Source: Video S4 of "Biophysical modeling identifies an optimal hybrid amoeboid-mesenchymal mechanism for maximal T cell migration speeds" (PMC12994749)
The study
The authors build a biophysical model of cells that move by blebbing, with or without adhesion to their surroundings, and film human T cells in 3D packed microgels.

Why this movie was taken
It is the experimental data behind the cell tracks and speed histograms. Activated primary human CD8+ T cells, labelled with CellTracker Green CMFDA (green), sit among polyacrylamide-based microgel particles (liquid-like solid, LLS) made with a rhodamine B monomer (presumably the red). Left column: microgels with type I collagen bound to their surface (Collagen-LLS). Right column: unconjugated microgels (Inert-LLS). Rows S1 and S2 are probably two samples per condition; this is not stated. Confocal z-stacks (4 µm steps, 10x objective) were taken every 3 min; the panels are probably maximum projections. The printed clock runs from 0 h to 16 h. Scale bar 500 µm.

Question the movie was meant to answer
How do T cells move in collagen-coated and inert microgels, and does their movement differ between the two?

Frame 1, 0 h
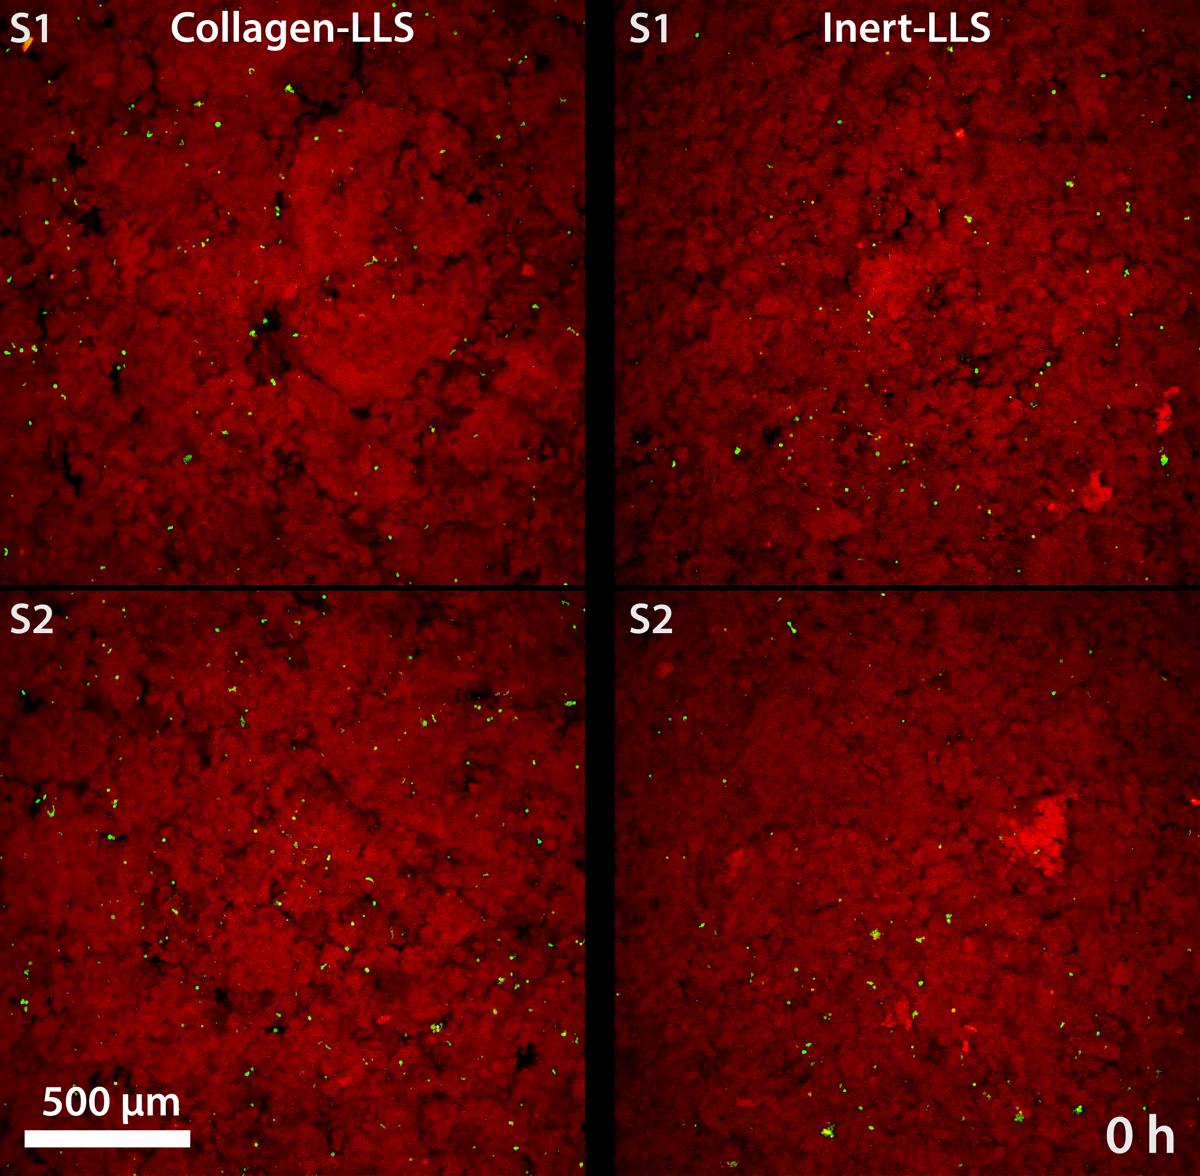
Activated human CD8+ T cells sit in a packed bed of soft hydrogel particles and must squeeze through the liquid-filled gaps between them or push particles aside. In other confined 3D settings, T cells crawl by actin flow and actomyosin contraction. Contraction can also raise internal pressure and drive blebs, where membrane lifts off the cortex. Integrins need not be engaged if a cell can brace against its surroundings. Collagen offers a possible foothold, since activated T cells can carry the collagen-binding integrins α1β1 and α2β1. The inert gel lacks that ligand, so the comparison asks how much adhesion adds to migration that confinement alone may support.

At 0 h the T cells, filled with CMFDA dye that live cells trap in their cytoplasm, are dispersed mostly as single compact bodies, with a few pairs or small clumps and an occasional elongated cell. Many lie within the densely packed gel, others in or beside the larger voids, most obvious in collagen S1. Collagen S2 holds about twice as many cells as the other three fields, which are similar to one another, so the S1 fields make the fairest comparison between gels. One frame cannot show which cells are motile, and blebs are too small to resolve at this magnification.

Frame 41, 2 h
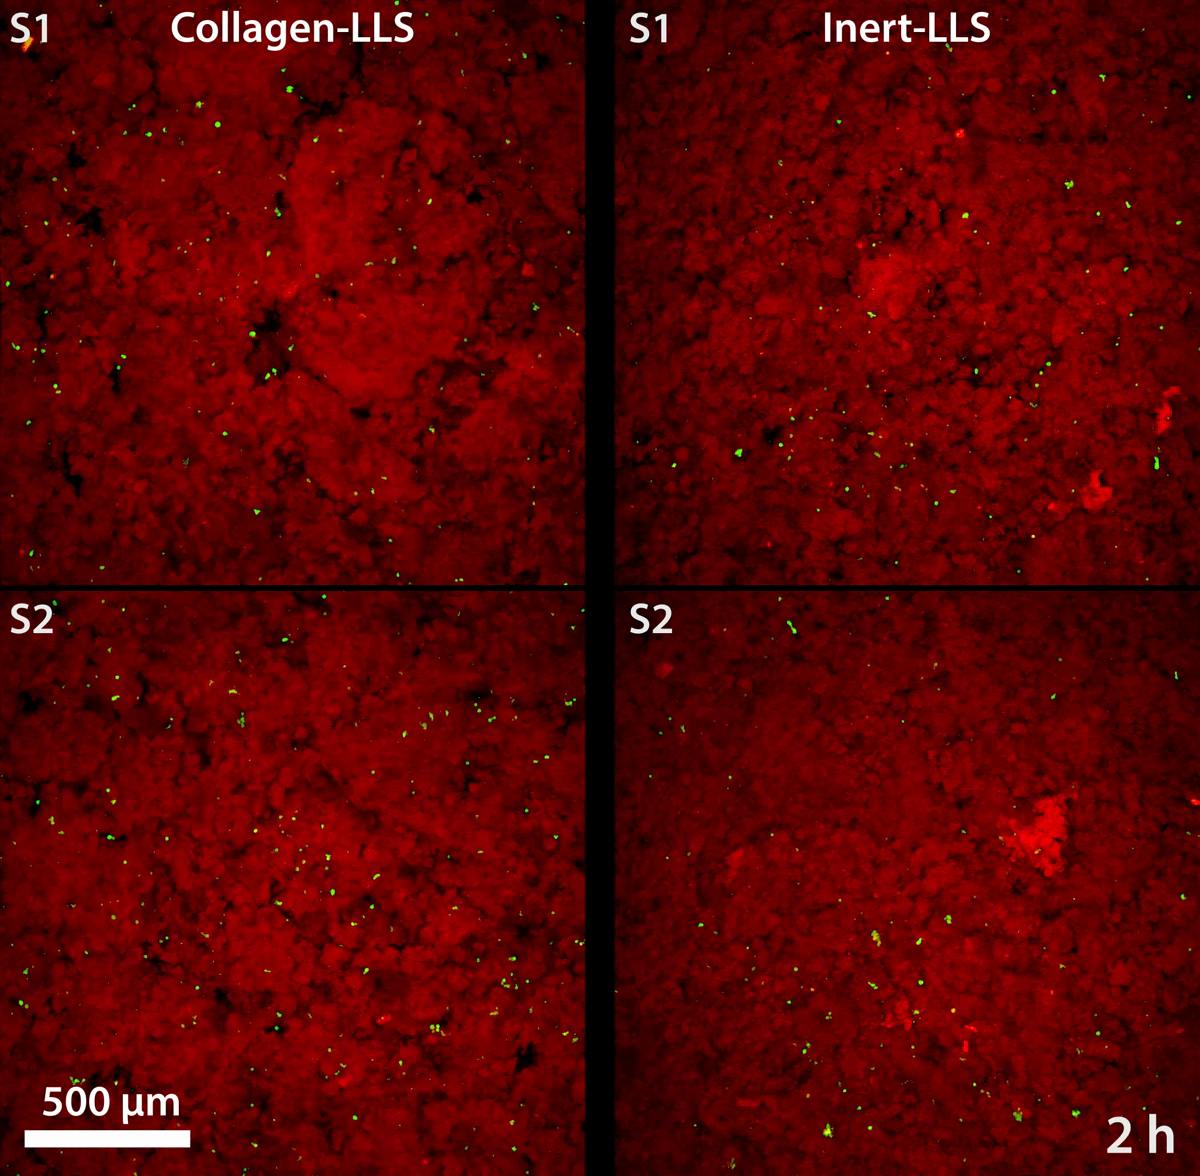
T cells on collagen are already migrating, while those in inert gel mostly jiggle on the spot. Over two hours about 40 cells in the two collagen fields each shift more than 60 µm within an hour, the fastest nearly 200 µm, and only one does so in inert gel. Collagen S1 and the inert fields start with similar numbers of cells, so crowding does not explain the gap. It fits integrins, probably α1β1 or α2β1, giving cells traction on collagen, though differences in particle packing or cell health could also contribute. The microgel bed itself does not shift, so cells are moving themselves rather than being carried.

Both gels also hold parked cells. In collagen S1 a bright cell at the side of the large void stays put, while another inside the void disappears from view within about half an hour and two meet at its lower rim. In inert S1 the bright clump near the dense gel pieces rearranges and loses part of its dye-filled mass without travelling, so its cells may have separated or one may have died. No shared direction is evident.

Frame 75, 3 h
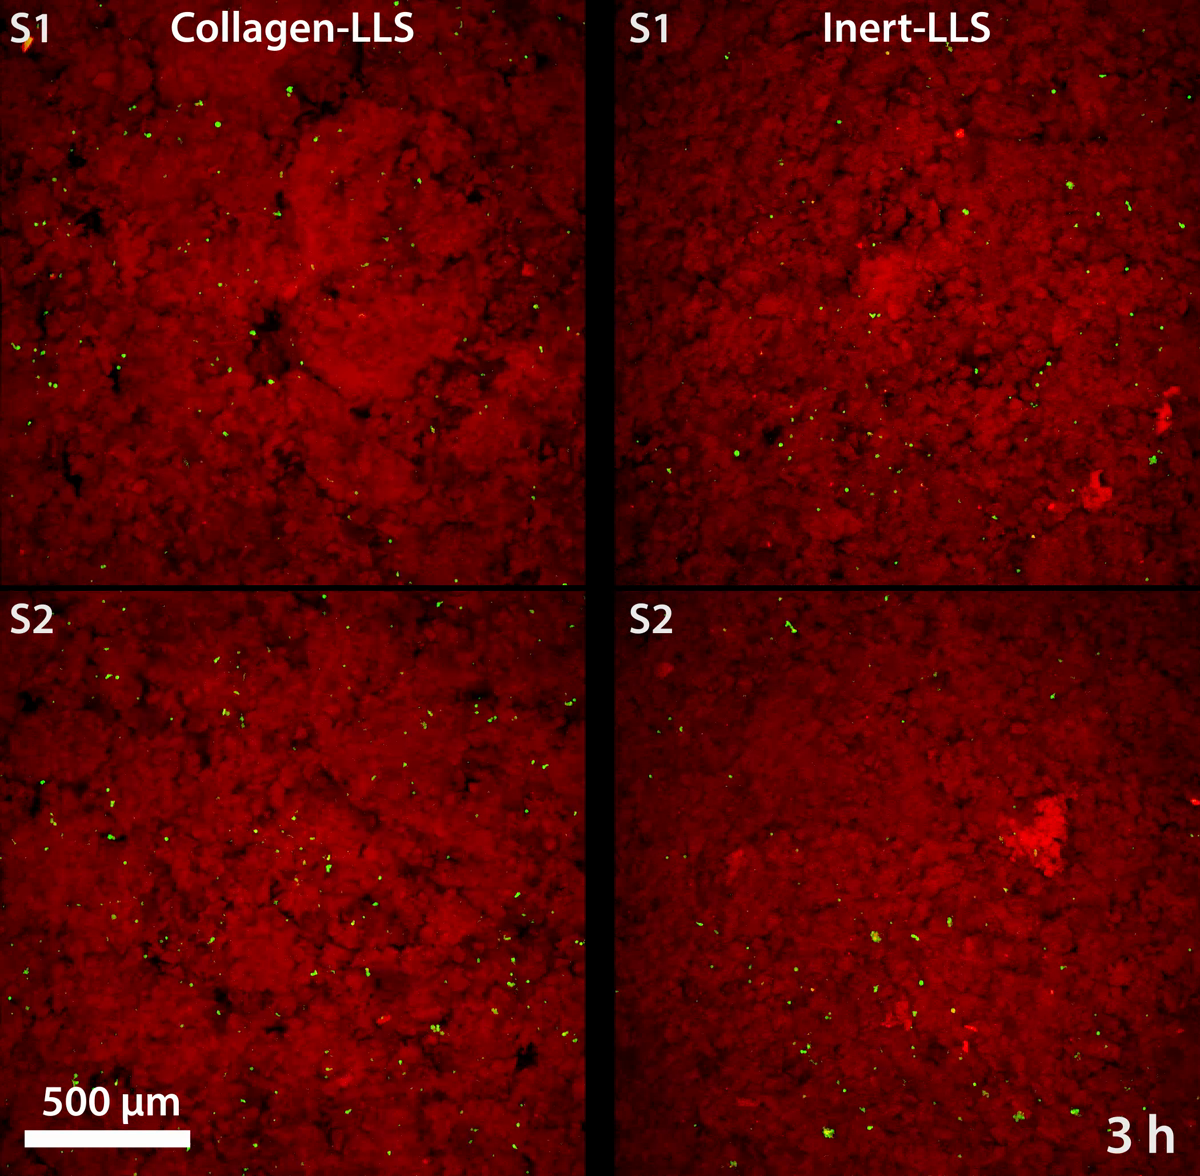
T cells on collagen keep crawling, and cells in inert gel keep deforming without getting far. About 27 collagen cells shift more than 60 µm within an hour, against two in inert gel, and the directions are scattered, which argues against a steady gradient. In collagen S2 the central group changes arrangement as cells come and go around others that stay. That fits stop-and-go search through a network of gaps. A bright two-lobed body in a gap toward one side of S2 holds its place throughout.

One cell in inert S2 is the exception. At the edge of the field it sits nearly still, then moves about 100 µm in 12 minutes just after 2 h, roughly 8 µm/min, and vanishes from view, perhaps leaving the imaged depth. So a cell without added collagen can at times move fast, possibly by bracing in a gap, though an open channel or local flow could also carry it. The rest stay close to where they began. In inert S1 the bright clump near the dense gel pieces becomes more compact with little net shift, as if the contractile machinery works but finds little grip.

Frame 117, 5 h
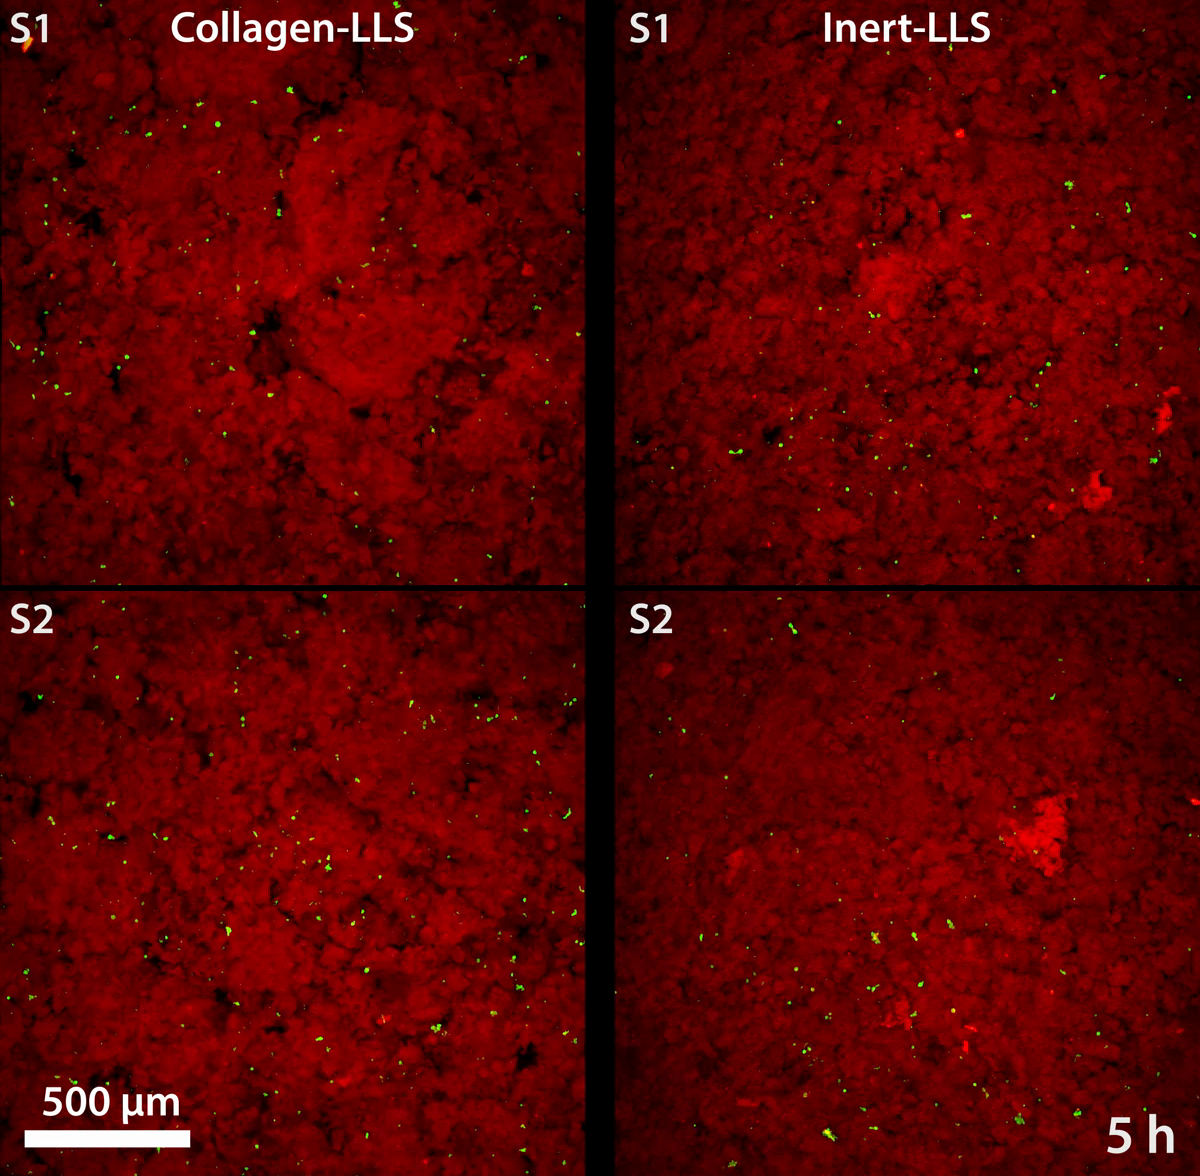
The difference between gels holds at 5 h: about 35 collagen cells shift more than 60 µm within an hour, while no cell in either inert field does. One cell in collagen S2 covers nearly 300 µm in an hour, close to 5 µm/min net, so long directed runs occur on collagen alongside local turning. This is still slower than the more than 10 µm/min average reported for T cells in lymph nodes (PMC4865483), where tissue also supplies guiding cells and chemokines.

Pausing is also part of the collagen behaviour. In collagen S1 a cell at the lower rim of the large void moves about 40 µm into the gel just below it and stops there, while the bright cell at the void's side stays put.

In inert S1 a bright cell low in the field stretches from about 23 µm to a dumbbell about 50 µm long, yet its centre hardly moves. It may be extending without traction, or it may be two attached cells pulling apart. The bright clump near the dense gel pieces slowly loses dye in place, which suggests dying cells, since neighbouring parked cells keep theirs.

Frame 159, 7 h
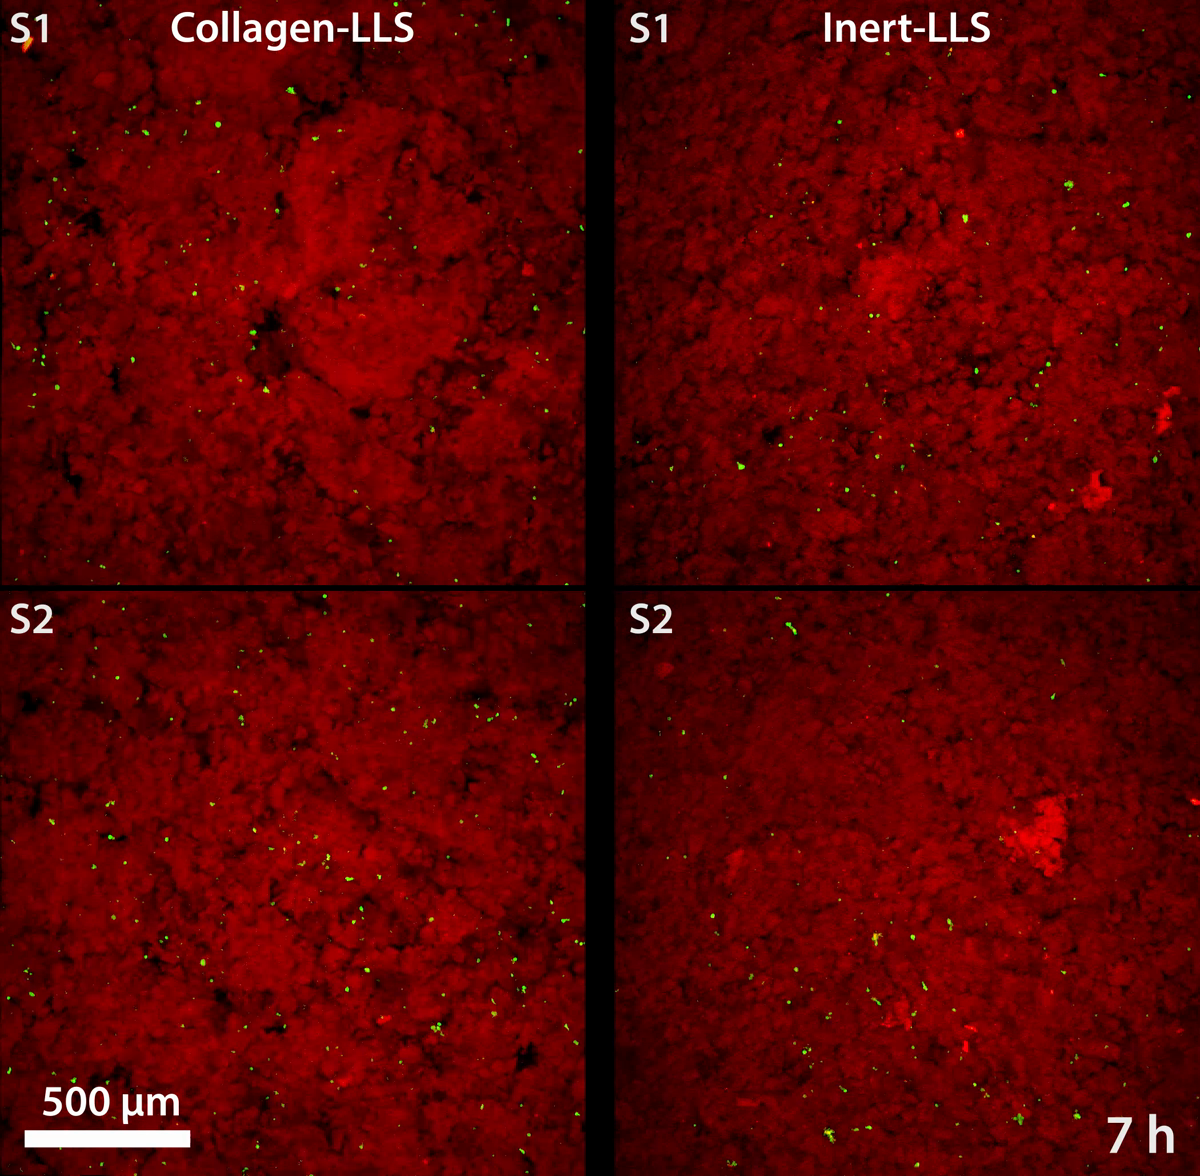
T cells on collagen remain motile at 7 h, alternating runs with stops. About 30 of them shift more than 60 µm within an hour, against one in inert gel. In collagen S1 one runs about 160 µm in an hour to the edge of the large void, while the cell just below the void and the bright one at its side stay parked. In collagen S2 a bright cell leaves the knot in the central group, moves about 100 µm in roughly an hour and settles at a new site. Cells therefore leave contacts and form new ones rather than simply dispersing.

In inert S1 the low cell rounds up again early in the interval, then creeps about 30 µm over the last hour or so, well under 1 µm/min. Shape cycles without matching travel are what poor traction would look like, although two attached cells could look similar.

Bright bodies persist in both gels, including the clump low in collagen S2 and the dumbbell near the top of inert S2. Activated T cells can form clusters through LFA-1 and ICAM-1 (PMC6143661), so some parked bodies may be held by neighbours rather than lack grip on the gel.

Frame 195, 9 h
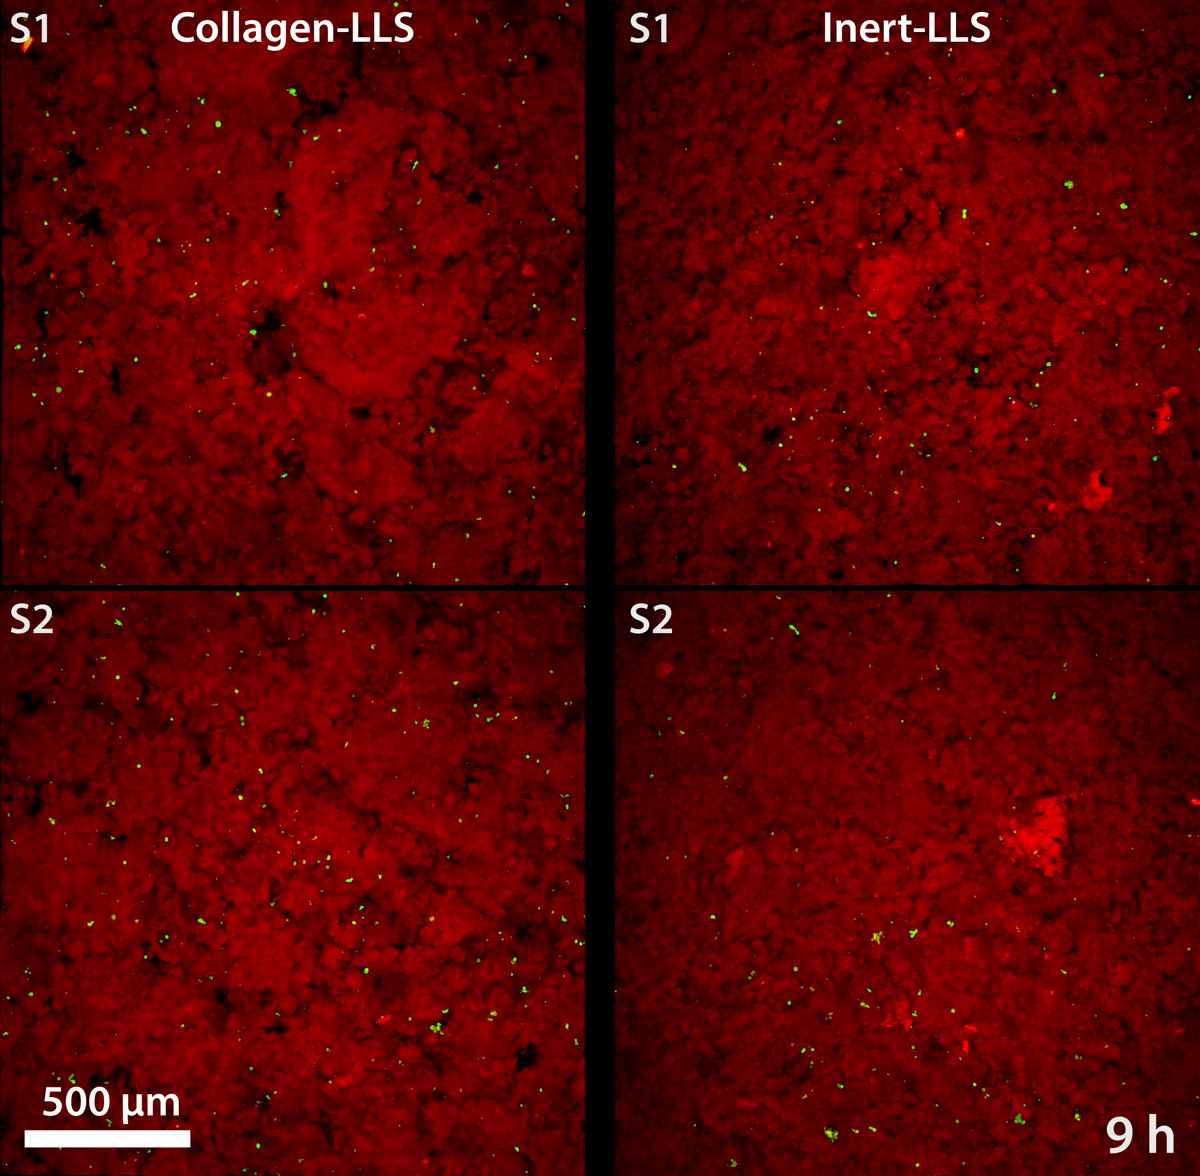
At 9 h T cells on collagen are still crawling and those in inert gel still are not: about 25 shift more than 60 µm within an hour on collagen, none in inert gel. Runs of about 150 µm in an hour occur in both collagen fields.

One long pause in collagen S2 ends abruptly. The body parked in a gap on one side loses its larger lobe between two frames, within 3 minutes, at about 8.2 h, while a small remnant stays. No cell appears beside the gap, and the motile cell nearby can be followed separately throughout. Lysis, which would spill the trapped dye at once, explains this better than crawling away, though a quick exit in depth remains possible. Some parked cells may therefore be failing rather than resting.

The bright cell beside the void in collagen S1 stays put, and so does the low clump in S2, consistent with adhesion between cells or long inactivity.

In inert S1 two or three bodies just below the dense patch, there since the start, draw together without leaving. In inert S2 the upper dumbbell holds its place. These cells can change shape and contacts but hardly travel.

